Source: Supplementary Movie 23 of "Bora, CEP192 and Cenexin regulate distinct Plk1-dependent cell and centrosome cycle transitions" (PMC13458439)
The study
The authors deplete three proteins that help activate the kinase Plk1 (Bora, Cep192 and Cenexin), singly or together, in human cells and ask what each contributes to the cell and centrosome cycles.

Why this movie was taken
It belongs to the series timing G2 phase after siRNA. The cells are hTERT-RPE1 with endogenously tagged mRuby-PCNA. From its place in the list it is probably the Cep192 plus Cenexin co-depletion, but the available text does not state the treatment for this file. PCNA reports cell-cycle stage: diffuse and low in the nucleus in G1, punctate in S phase, more uniform and brighter in G2, and off the chromatin in mitosis. SiR-tubulin (microtubules) and SPY505-DNA were also added. The colour key is not given; red is probably PCNA, green tubulin and blue DNA. Single panel, one image every 10 min, clock 00:00 to 05:10 (h:min). Scale bar 5 µm.

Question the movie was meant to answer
How long do cells with this treatment spend in G2, and do they enter mitosis during the recording?

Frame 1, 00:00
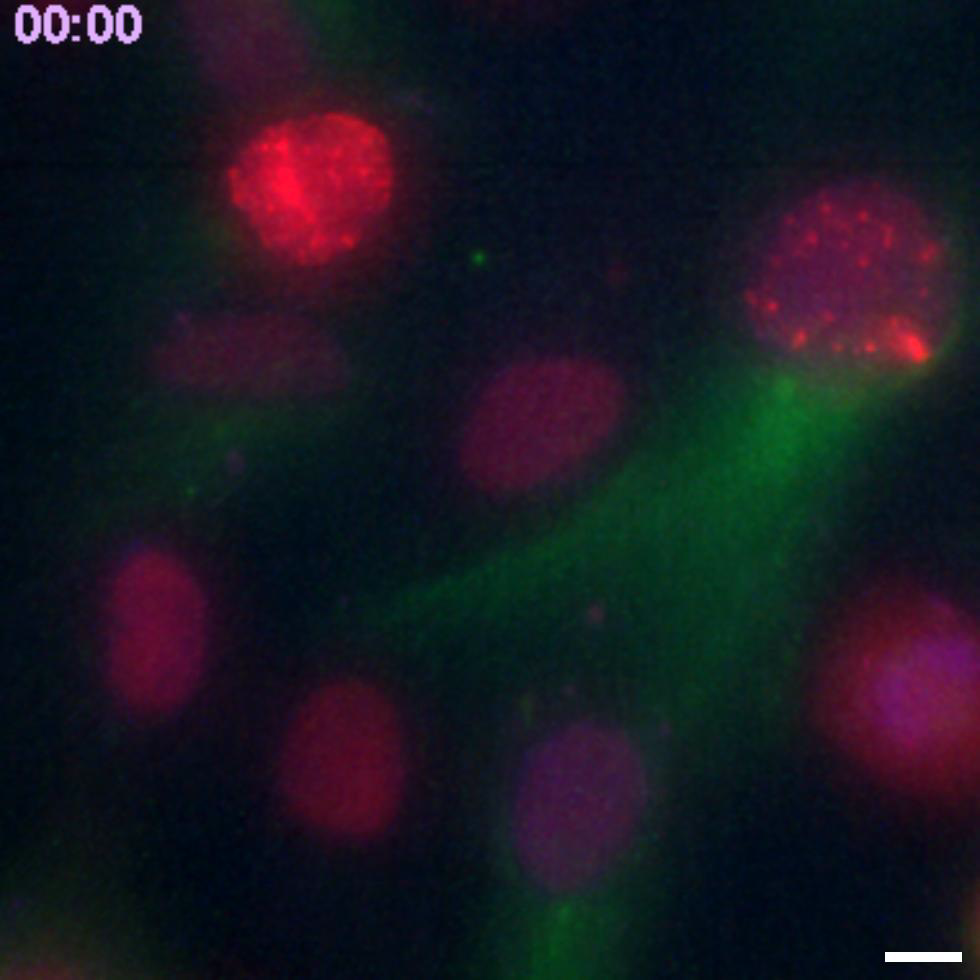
These RPE1 cells are at different points in the cell cycle, and each nucleus shows its stage through PCNA, the sliding clamp that tethers DNA polymerase at replication forks. Clamps cluster into foci while DNA is copied. When the foci dissolve, G2 begins, and it ends when the nuclear envelope breaks down and PCNA spills into the cytoplasm. Plk1 promotes that entry: Bora helps Aurora A activate it in the cytoplasm, while Cep192 provides an activating platform at centrosomes and Cenexin is a centriolar Plk1 partner. The experiment asks whether G2 lengthens or mitosis fails when such inputs are removed, here probably Cep192 and Cenexin.

Two cells are in S phase, probably at different points. One nucleus is loaded with PCNA, with dense small foci and a large elongated cluster, as in mid S phase. The other has sparse, mostly peripheral foci and one large patch at its edge, as expected when late-replicating heterochromatin is being copied, so it is the likelier to start its G2 clock soon. A rounded cell at the edge of the field has PCNA spread around a DNA mass, so it is probably already in mitosis. The remaining nuclei have smooth PCNA; the dimmer ones are probably G1, but one frame cannot firmly separate G1 from G2. Tubulin fills a few cell bodies without resolving a spindle.

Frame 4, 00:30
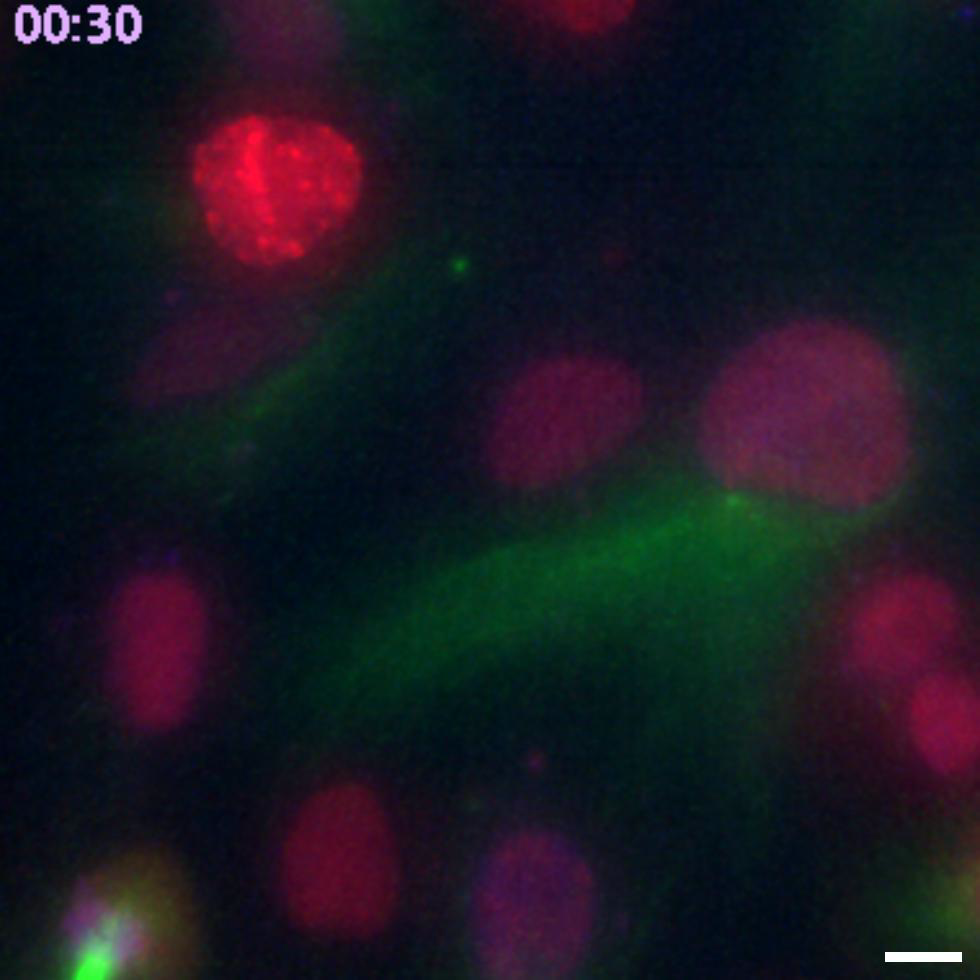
The large nucleus with sparse peripheral foci has finished copying its DNA and entered G2, so its G2 clock starts here. Its PCNA foci fade by 00:10, only faint ones remain along the lower edge at 00:20, and at 00:30 the clamp is evenly spread. The last replication forks have probably terminated and the clamps been unloaded into the soluble nuclear pool. A tubulin focus now sits against this nucleus, probably the centrosome where its microtubules converge.

The rounded neighbour was indeed mitotic: by 00:10 it has two separate DNA masses with PCNA still cytoplasmic, and by 00:30 PCNA is concentrated in two small daughter nuclei, as expected once new envelopes resume nuclear import. A cell at the opposite edge has intense tubulin beside condensed DNA, with PCNA outside it, so it is probably in mitosis with a spindle. Mitosis is therefore not blocked in every cell. The PCNA-rich nucleus keeps its foci and is still replicating.

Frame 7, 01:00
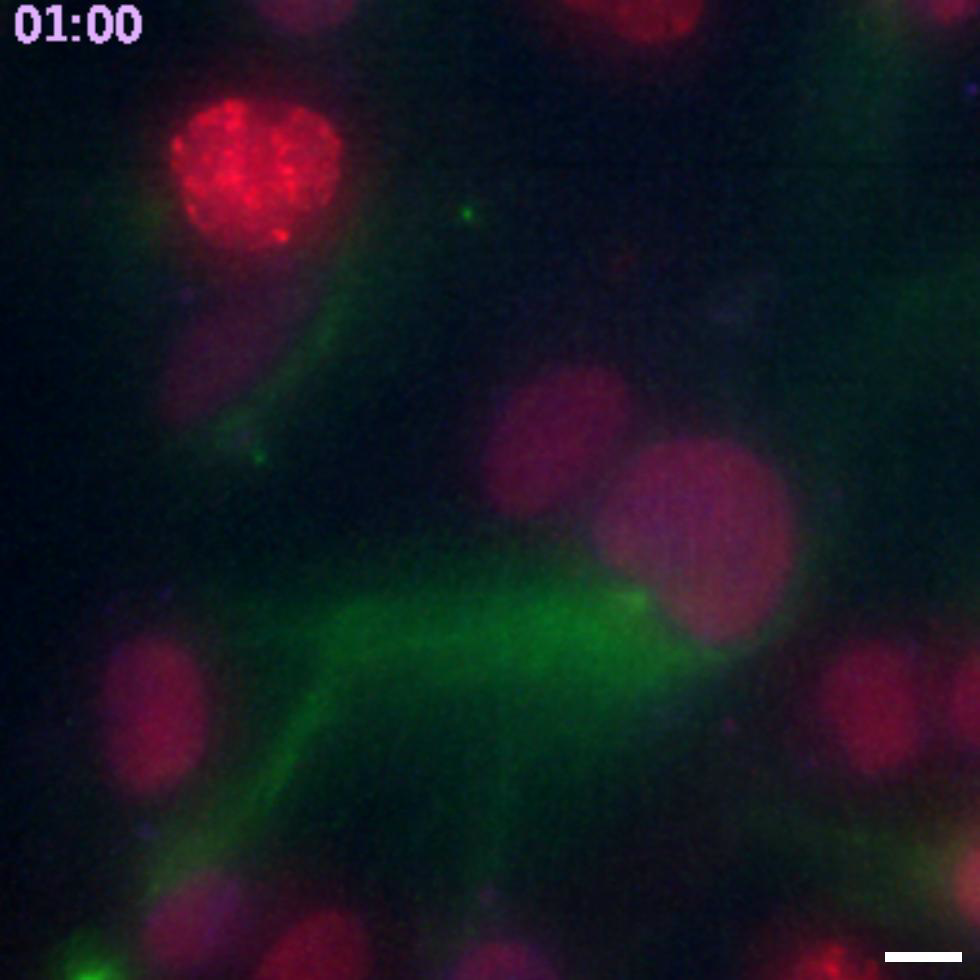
The large nucleus is now 30 min into G2 and still shows no sign of mitotic entry: PCNA stays smooth and confined to the nucleus, so the envelope is intact. The cell is still polarised and moving. Its microtubules fan out from the focus beside the nucleus, and the nucleus travels toward that array at about 3.5 µm per 10 min, dented where the focus sits. Microtubule motors probably help position it. The focus has not visibly split, though two unseparated centrosomes would look the same here.

The tubulin-rich cell at the edge has left mitosis. PCNA fills a small DNA-positive nucleus from 00:40, and by 00:50 this lies beside a compact, intense tubulin focus, probably the midbody, with its sister out of view. The newborn daughter spreads at once: a microtubule-filled process grows ahead of its nucleus and by 01:00 reaches the array of the G2 cell. The earlier pair of daughter nuclei has moved apart.

In the PCNA-rich nucleus the elongated cluster gives way to scattered coarse foci, probably as replication moves to other domains. A dimmer nucleus that had been smooth at 00:00 gains weak PCNA foci, several at its periphery, by 00:40, so it is probably replicating too, before it drifts out of view. Another nucleus with foci is entering the field.

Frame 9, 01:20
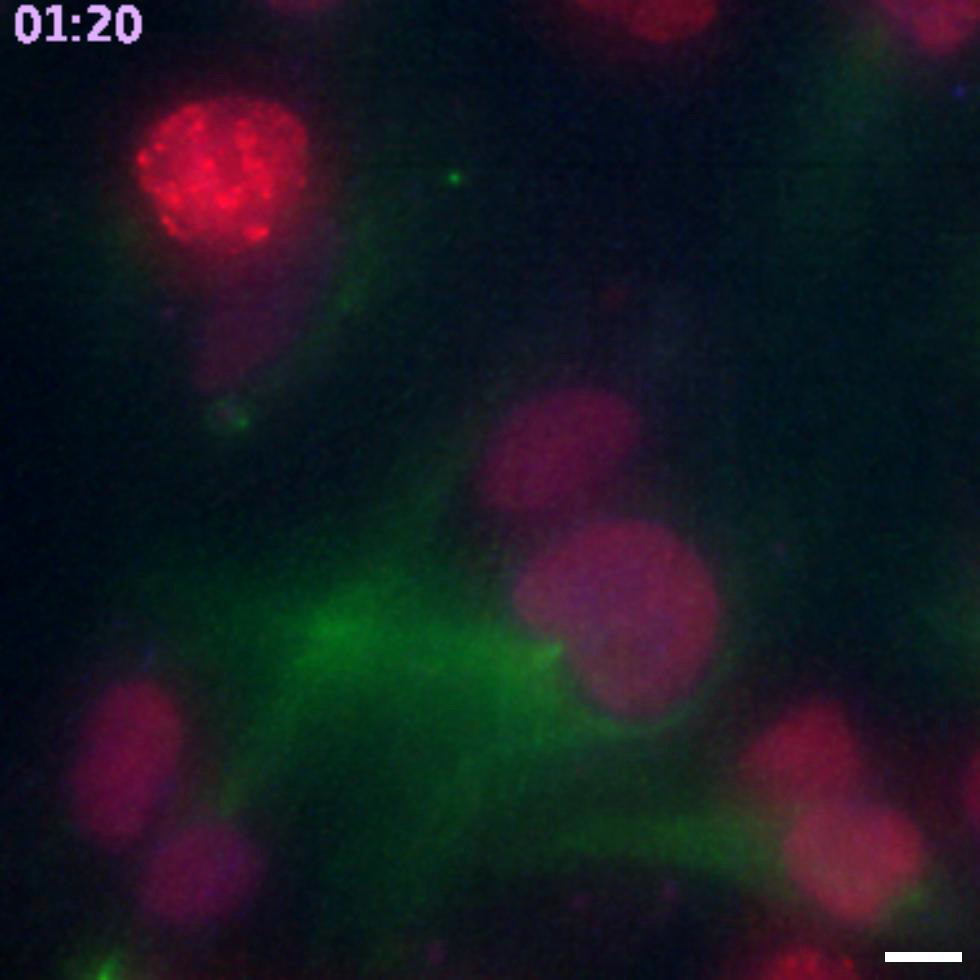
The large nucleus is now 50 min into G2, and its cell is still behaving as a migrating interphase cell. PCNA remains smooth and nuclear, the envelope is intact and the cell has not rounded up. Its nucleus advances about 7 µm in 20 min, with the probable centrosome still lodged in the dent, so nucleus and microtubule array move as a unit. A diffuse tubulin patch farther forward marks the place where the newborn daughter's process meets this array. A faint strand continues in the same line on the far side, so the daughter is probably extending its leading process under or over the G2 cell. The patch is therefore crossed microtubules of two cells rather than a second centrosome.

Another tubulin-rich cell crawls in, sending a microtubule-filled process ahead of its nucleus. That nucleus overlaps a neighbour's, probably because the cells are passing over each other. Its smooth PCNA excludes obvious S phase but cannot distinguish G1 from G2.

The PCNA-rich nucleus is still replicating, with coarse foci inside and along its periphery, so its G2 clock has not started.

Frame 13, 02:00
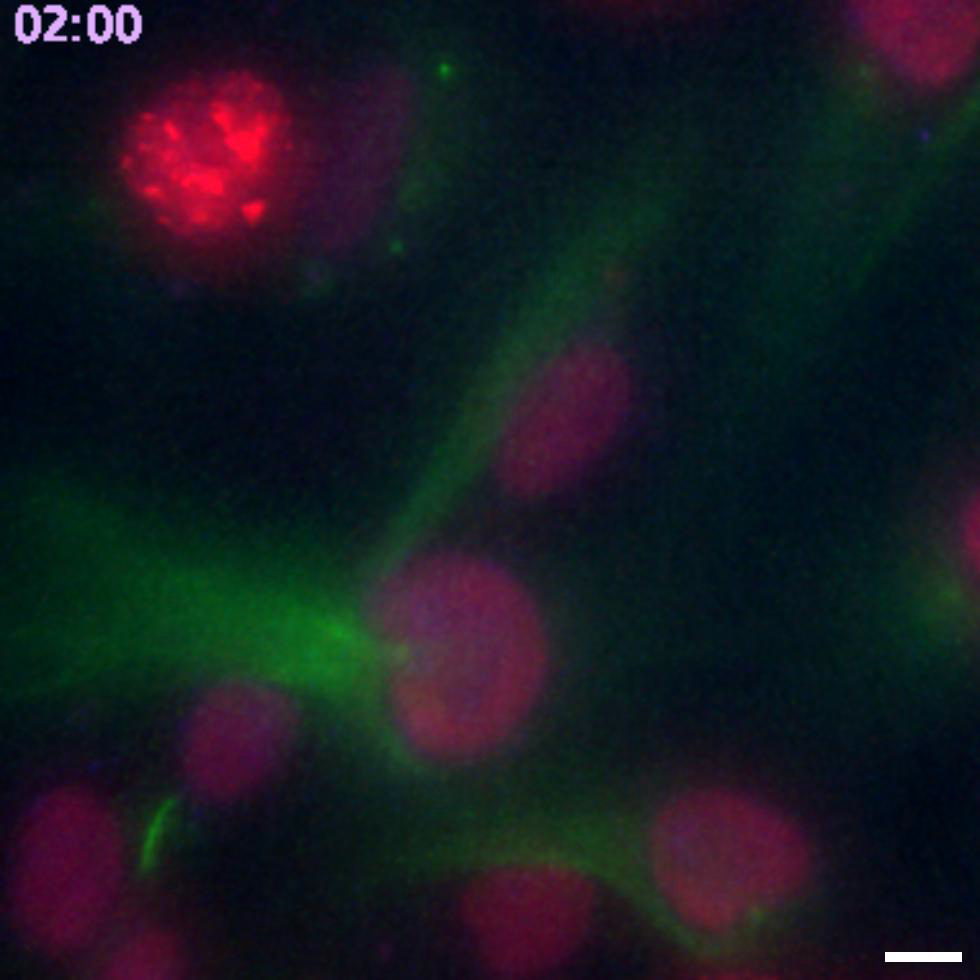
The large nucleus is now 90 min into G2 and still uncommitted to mitosis: PCNA stays smooth and nuclear, and the cell keeps migrating. Its nucleus moves another 11 µm or so, and the probable centrosome sinks into a deepening notch, suggesting that the microtubule array and nucleus press against each other as they advance. The strand beyond the G2 cell thickens into a broad microtubule-filled process, while the newborn daughter's nucleus follows about 9 µm toward the notch. The daughter is probably crawling across the G2 cell, with its leading process already through and its nucleus still behind.

The PCNA-rich nucleus remains in S phase, but its clamps gather into fewer, larger clusters. This suggests progress toward late-replicating heterochromatin, though G2 has not begun.

The two overlapping nuclei cross and separate, confirming they belong to different cells. The tubulin focus left by the recent division drifts fully into view as a slender rod about 5 µm long. It trails the crawling daughter, which supports a midbody bundle still joining it to its sister.

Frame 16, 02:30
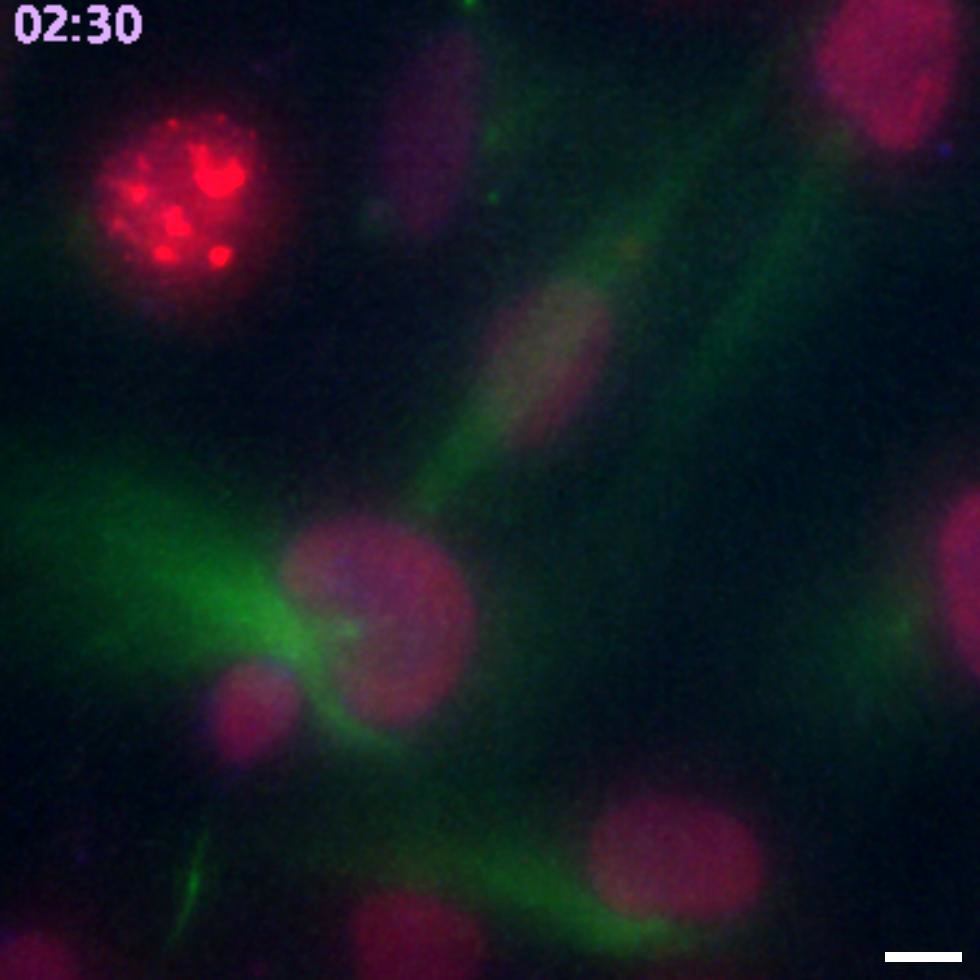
The large nucleus has now spent 2 h in G2 without entering mitosis. Its PCNA stays smooth and nuclear, and the cell remains spread and motile. This is not yet evidence of delay: the siControl cell in Supplementary Movie 8 spends about 4 h in G2. The nucleus advances another 5 µm or so and becomes kidney-shaped around the probable centrosome, without breaking its envelope. No separated centrosome pair is resolved.

The newborn daughter's nucleus reaches the mouth of that notch by about 02:20 and presses against the microtubule bundle there. Its outline in PCNA shrinks to about half its earlier area while the signal grows brighter, as expected if the nucleus is being squeezed. The dent was already present before it arrived, so microtubules probably began it and the crossing cell may now add to it.

The PCNA-rich nucleus moves further through late S phase: small foci thin out while a few large clusters persist and compact, as expected when the last forks work within heterochromatin blocks. G2 has not begun.

The midbody bundle straightens and stretches to about 7 µm with thin tapering ends, probably as the daughters crawl apart.

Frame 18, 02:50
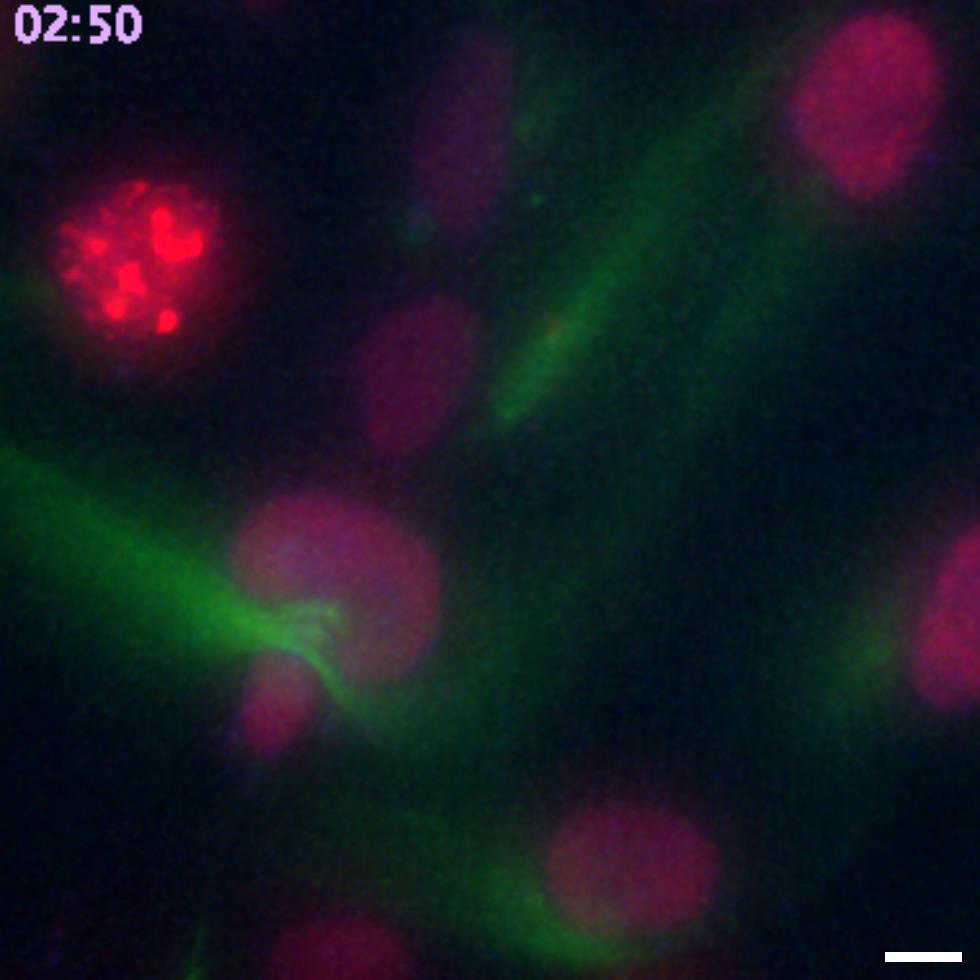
The large nucleus is now 2 h 20 min into G2 and still not committed to mitosis: its PCNA stays smooth and nuclear. It advances about 3.5 µm and remains deeply notched, but the notch now holds more than its own microtubules. The newborn daughter's nucleus has drawn out into a wedge whose DNA reaches up into the notch, while only its rear stays bright in PCNA. A squeezed, thinned front would give this pattern. The tubulin at the notch, which had looked like one focus, resolves into strands that curve around this tip, and the array ahead tightens into a narrow bundle. These are probably interphase microtubules of two cells pressed together, not a spindle, so the number of centrosomes here is uncertain.

The PCNA-rich nucleus moves about 5 µm but keeps nearly the same large clusters, so clamps remain loaded on the same late-replicating domains and S phase continues.

Beyond the G2 cell, a dim nucleus slides out from the microtubule-filled process whose tip retracts about 7 µm, so those two belong to different cells. The process probably belongs to the daughter crossing below.

The probable midbody bundle leaves the field, so abscission cannot be judged.

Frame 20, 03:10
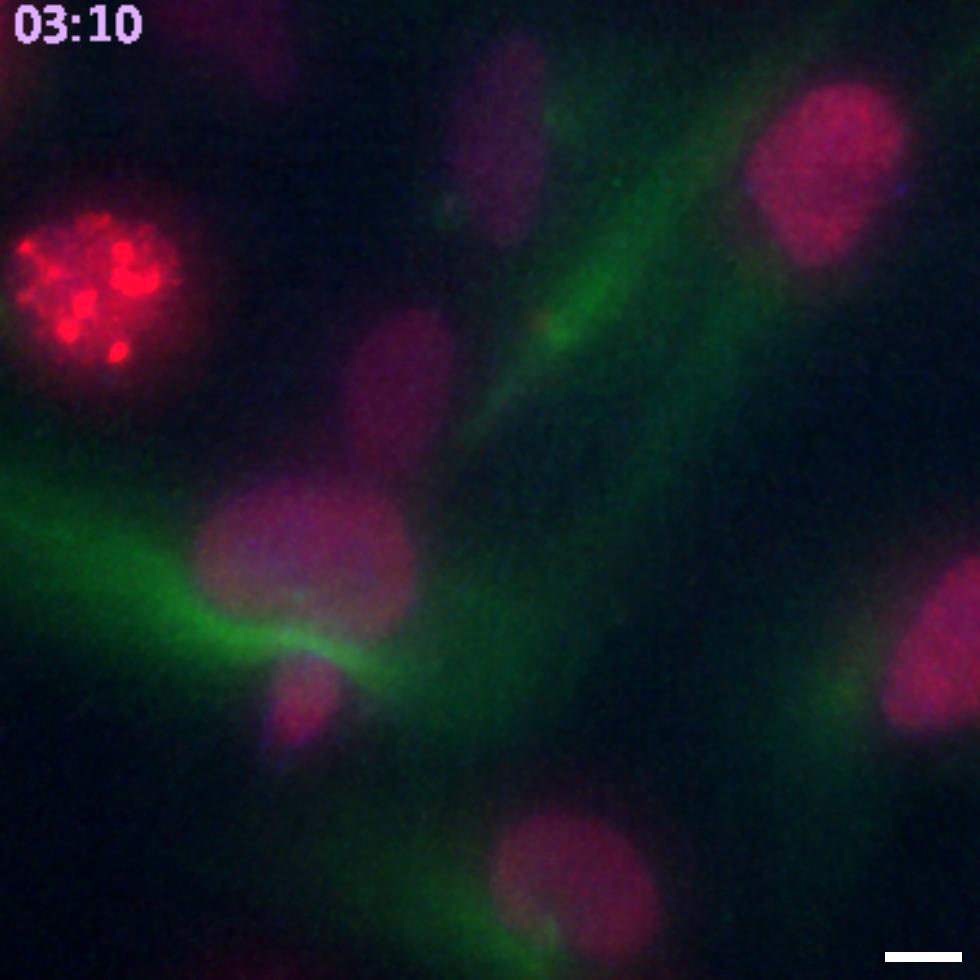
The large nucleus is now 2 h 40 min into G2, and its cell is still in interphase: PCNA stays smooth and nuclear, so the envelope is intact. Its deep notch opens into a shallower concave edge as the strands draw together into one bundle along its lower side. A faint tubulin dot remains over that edge, but it cannot be identified as a centrosome.

The newborn daughter's nucleus is now stretched across the bundle, its DNA reaching the large nucleus while its PCNA-bright rear remains on the near side. It is probably being drawn through the gap between the G2 cell's microtubules and the substrate or the cell above. It lies in the concavity, so both its passage and the shifting bundle could be reshaping the large nucleus.

The PCNA-rich nucleus keeps the same large clusters while moving 3–4 µm. Late heterochromatin replication continues, so its G2 has not begun.

In the microtubule-filled process beyond, a dense focus shifts another 6 µm or so, leaving a thin tail that points back toward the G2 cell. If this is the daughter's leading process, the focus is probably its centrosome, running well ahead of a nucleus held back by the squeeze.

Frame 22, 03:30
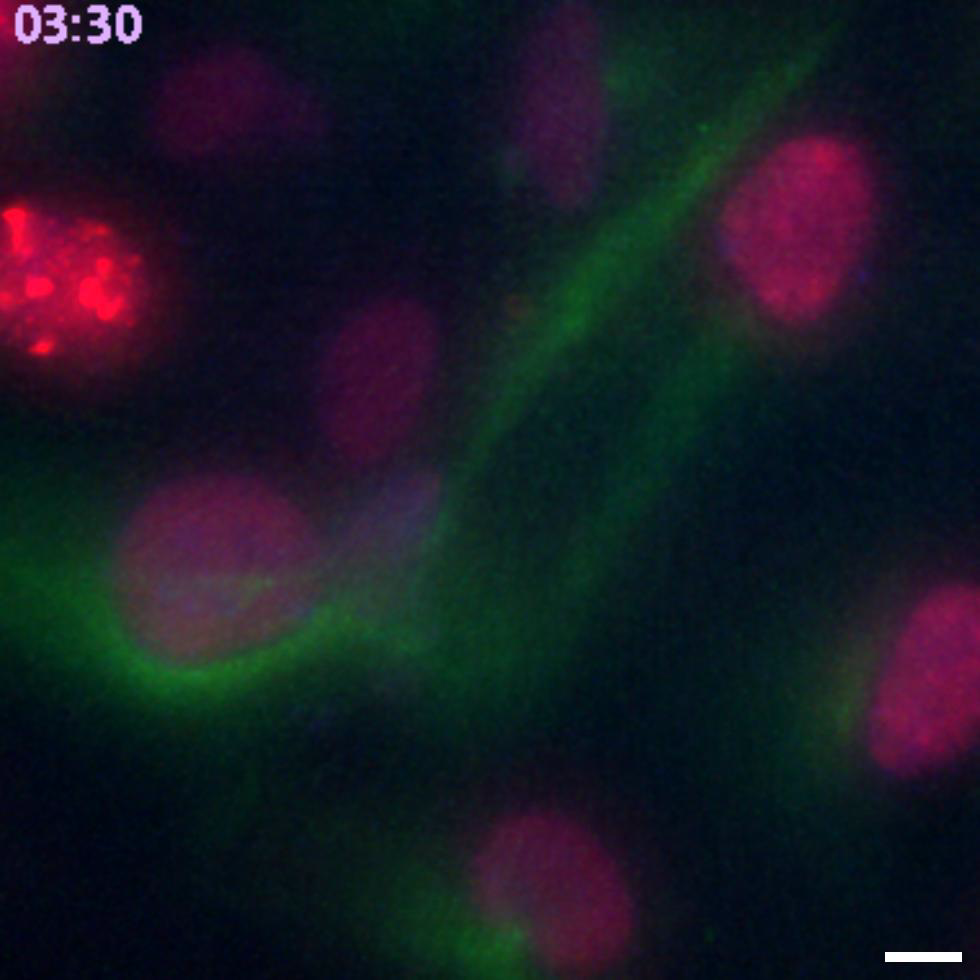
The large nucleus has now spent 3 h in G2 without entering mitosis: PCNA stays smooth and nuclear, with no DNA condensation or spindle. Its remaining concavity disappears as it becomes nearly round and moves about 6 µm. The bundle along its lower edge now cups it from outside, and a faint tubulin strand crosses it. This rounds the nucleus, not the cell, and is not prophase evidence.

The rounding coincides with the newborn daughter's nucleus slipping past. At 03:20 its DNA forms a continuous column across the bundle with a small PCNA-positive rear still behind. By 03:30 that rear has gone and a stretched, DNA-positive, PCNA-dim nucleus lies on the large nucleus's other flank. Release of a squeezed neighbour, together with the slackening array, would let the large nucleus spring back; the movie does not separate the two.

The PCNA-rich nucleus, partly leaving the field, retains large clusters and remains in late S phase.

The microtubule-filled process is now one long, thin strand whose tail runs down to the emerging nucleus, which strengthens the view that it belongs to the daughter. The bright nucleus moves alongside and shows faint PCNA mottling that is not yet clear replication.

